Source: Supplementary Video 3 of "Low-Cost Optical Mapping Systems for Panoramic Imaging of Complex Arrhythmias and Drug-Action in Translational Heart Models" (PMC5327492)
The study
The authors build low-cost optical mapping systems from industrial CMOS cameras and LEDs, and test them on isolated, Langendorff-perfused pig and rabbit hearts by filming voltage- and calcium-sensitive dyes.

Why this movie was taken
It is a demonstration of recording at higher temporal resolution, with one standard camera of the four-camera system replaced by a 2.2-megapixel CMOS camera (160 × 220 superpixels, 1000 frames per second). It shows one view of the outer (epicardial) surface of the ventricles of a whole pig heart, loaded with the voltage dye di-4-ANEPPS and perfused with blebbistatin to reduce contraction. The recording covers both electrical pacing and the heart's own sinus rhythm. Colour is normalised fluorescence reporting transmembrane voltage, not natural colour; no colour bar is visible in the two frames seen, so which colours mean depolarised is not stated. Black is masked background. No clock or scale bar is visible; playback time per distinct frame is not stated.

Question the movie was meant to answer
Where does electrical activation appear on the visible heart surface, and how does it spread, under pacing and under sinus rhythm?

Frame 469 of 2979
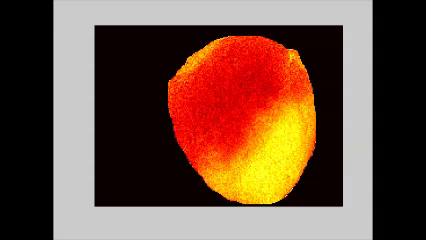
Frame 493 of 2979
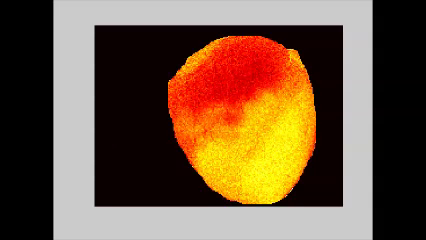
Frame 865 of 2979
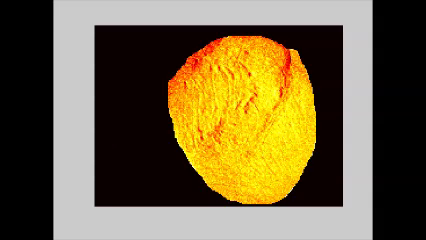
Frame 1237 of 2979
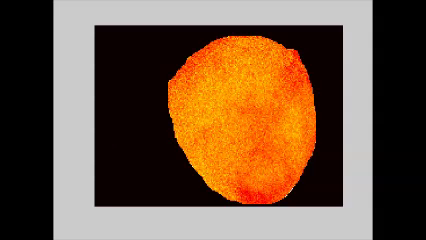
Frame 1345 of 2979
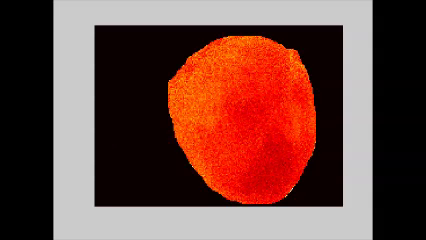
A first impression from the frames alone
The pale left mid-wall step of the paced beat resembles the footprint of the sinus-beat breakthrough island. Seen: at frame 493 the left mid-wall stands at an intermediate level with a fairly sharp upper border, and a small late patch sits at its inner end. In the sinus beat (1963-1969) the left island has an upper border at nearly the same height and an inner border close to where that late patch lay. The match is approximate: by frame 469 the paced arm had appeared lower, toward the apex, and it filled upward. Established: myocardium fed by Purkinje fibres can activate from deep to superficial layers, and an intermediate optical level can mean that only part of the sampled wall has fired. Inference: both beats may use the same deep unit, by entry of the paced wave into the local Purkinje network, by a structural boundary such as a change in fibre direction or wall thickness, or by a conducted impulse arriving early and fusing with the paced wave. The summary judged fusion unlikely because the left side rose about 35 frames before a conducted impulse was expected, but that assumes the same AV delay in both beats.

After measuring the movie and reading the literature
Paced and natural heartbeats share one boundary
On one pig heart's right ventricle, the electrical wave crosses a sharp line in the same place in one paced and one natural beat, but the rest of the natural beat's early patch is not clearly reproduced, so the line may be a tissue boundary or a sign of deep fast-conducting fibres.

The tests that would settle the cause could not be run: pacing across the line in the opposite direction, repeated beats, and recording from the deep wall or Purkinje fibres. What follows rests on one heart, one paced beat and one sinus beat.

The heart is seen with the right ventricle on the left (Fig. 3b), so the "left mid-wall" is the right ventricular free wall. The supplement already reports its sinus breakthrough. The question is whether the paced beat redraws that island.

One edge is redrawn. In maps of half-rise time, the steepest line at the top of the island agrees within 3 pixels, about 2 mm, in 12 of 13 sampled columns; other thresholds and smoothings give 9 to 12 of 13. The local gradient is the same in both beats, about 0.9 m/s apparent. The step reappears in both repolarisation maps but not in amplitude, which speaks against a display fault. Below it the paced beat fires nearly at once, about 4.5 m/s apparent; only 18 of 479 overlapping boxes of that size are as flat. A small late patch is real in the paced beat, about 2.8 ms behind its surroundings.

The rest does not hold up. The intermediate colour at frame 493 is a normal single-phase upstroke caught halfway, not a held level. The island's lower and inner borders have no clear paced counterpart; the front climbs continuously from the apex. The late patch lies about 5 mm inside the sinus inner border and is not a sinus maximum. Fine timing correlates over the right ventricle (r 0.49, none of 188 shifts as good), but this is mainly the border: below it r is 0.32, falling to 0.20 at coarser scale, where 31 of 177 shifts do as well.

The cause is untested. Both waves cross the line towards the base, so a structural boundary is enough to explain it. The plateau suggests that deeper tissue led the surface, as reported for Purkinje-led activation in rabbit hearts. Against this, no second paced focus persists, part of the left ventricle also looks fast (about 2.7 m/s), and the upstroke test failed its control. Fusion with an atrial impulse is unlikely, since the mid-wall fired 87 ms after the atrial signal against 111 ms in sinus rhythm, but the preceding cycle is not shown.

None of the three other movies opened offers a sinus beat. What remains as new is small: one shared border in one right ventricle, with a deep common unit possible but unproven.

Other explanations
Probabilities overlap where causes can combine.
1. Retrograde entry into the local RV Purkinje network (about 25%). For: plateau within the sinus breakthrough area. Against: no separate paced focus; front is continuous from the apex; no electrograms.
2. Purely structural border (fibre direction, thickness, vessel) (about 35%). For: same gradient and direction in both beats, step in repolarisation too. Against: no simple reason for the plateau; no amplitude step or clear line in the resting image.
3. Fusion with a conducted atrial impulse (about 10%). An atrial signal precedes both beats (t50 315.6 and 1737.0). Atrium to RV-island interval is 174 frames (87 ms) paced and 222 (111 ms) sinus, so the conducted impulse would have to arrive about 24 ms sooner than in sinus. The preceding ventricular interval is not shown, so not excluded. The first reader's 35 frames becomes about 48 by t50.
4. Display, compression or motion artefact (about 5%). Against: limited columns, present in activation and repolarisation, pixel noise about 0.2 frame. Partly for: the line is nearly horizontal and source pixels were not available.
5. Front arriving around the RV margin (about 5%). Against: x=30 is later than x=40 from row 95 down to row 140 in the paced beat. The hidden surface and the stimulus site are not seen.
6. Coincidence of two unrelated borders (about 10%). Only one pair of beats; shifted maps argue against it at 8 and 12 px smoothing, less at 16 px.

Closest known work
Nearest opened: PMC4400155 (opened in passages): rabbit LV, atrial pacing gives almost simultaneous surface activation (about 2 ms), apical endocardial stimulation a nearly homogeneous upward spread, both ascribed to Purkinje fibres. Same: near-synchronous surface patch. Left as new: a single border co-registered between one paced and one sinus beat in a pig RV.
PMC5327492 (source, opened in passages): same movie, sinus breakthroughs; no comparison of beats.
PMC12433980 (opened in passages): human model, retrograde Purkinje activation under RV apical pacing; no epicardial border in the passages.
PMC12259691 (opened in passages): sheep RV outflow wall contains intramural Purkinje fibres, more near the endocardium; different region.
PMC6399141 (opened in passages): pig hearts optically mapped in sinus rhythm and pacing; compares methods, not borders between beats.
PMC7957598 (opened in passages): mouse LV breakthrough sites.
PMC12062794 (not opened; listing only): sinus and paced maps in patients; abnormal areas may differ with wavefront.

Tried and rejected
Partial-depth pause at the intermediate level: rejected, single-phase upstroke. Second paced focus: does not survive smoothing. Upstroke inflection as depth marker: 0.50-0.53 in RV mid-wall and low wall, but the known sinus LV breakthrough gave 0.41 where a front rising to the surface should be above 0.5, so the measure failed its control and its null means little. Whole-footprint match: not supported; without the border r falls to 0.20-0.32 and at 12 and 16 px 14 and 31 of 177 shifts do as well. Late patch equal to sinus inner border: about 5 mm off. High-pass residual at the patch is +3.5 to +5.4 frames paced, but +0.06 to -2.1 in sinus. Full-row artefact: not supported. Plateau as the only fast region: rejected, an LV box runs at about 2.7 m/s. My first statement that the band is confined to x 38-78 was too narrow: in the paced beat it reaches about x 94. Other movies: no sinus beat. Nine literature searches found no equivalent, in open papers only.

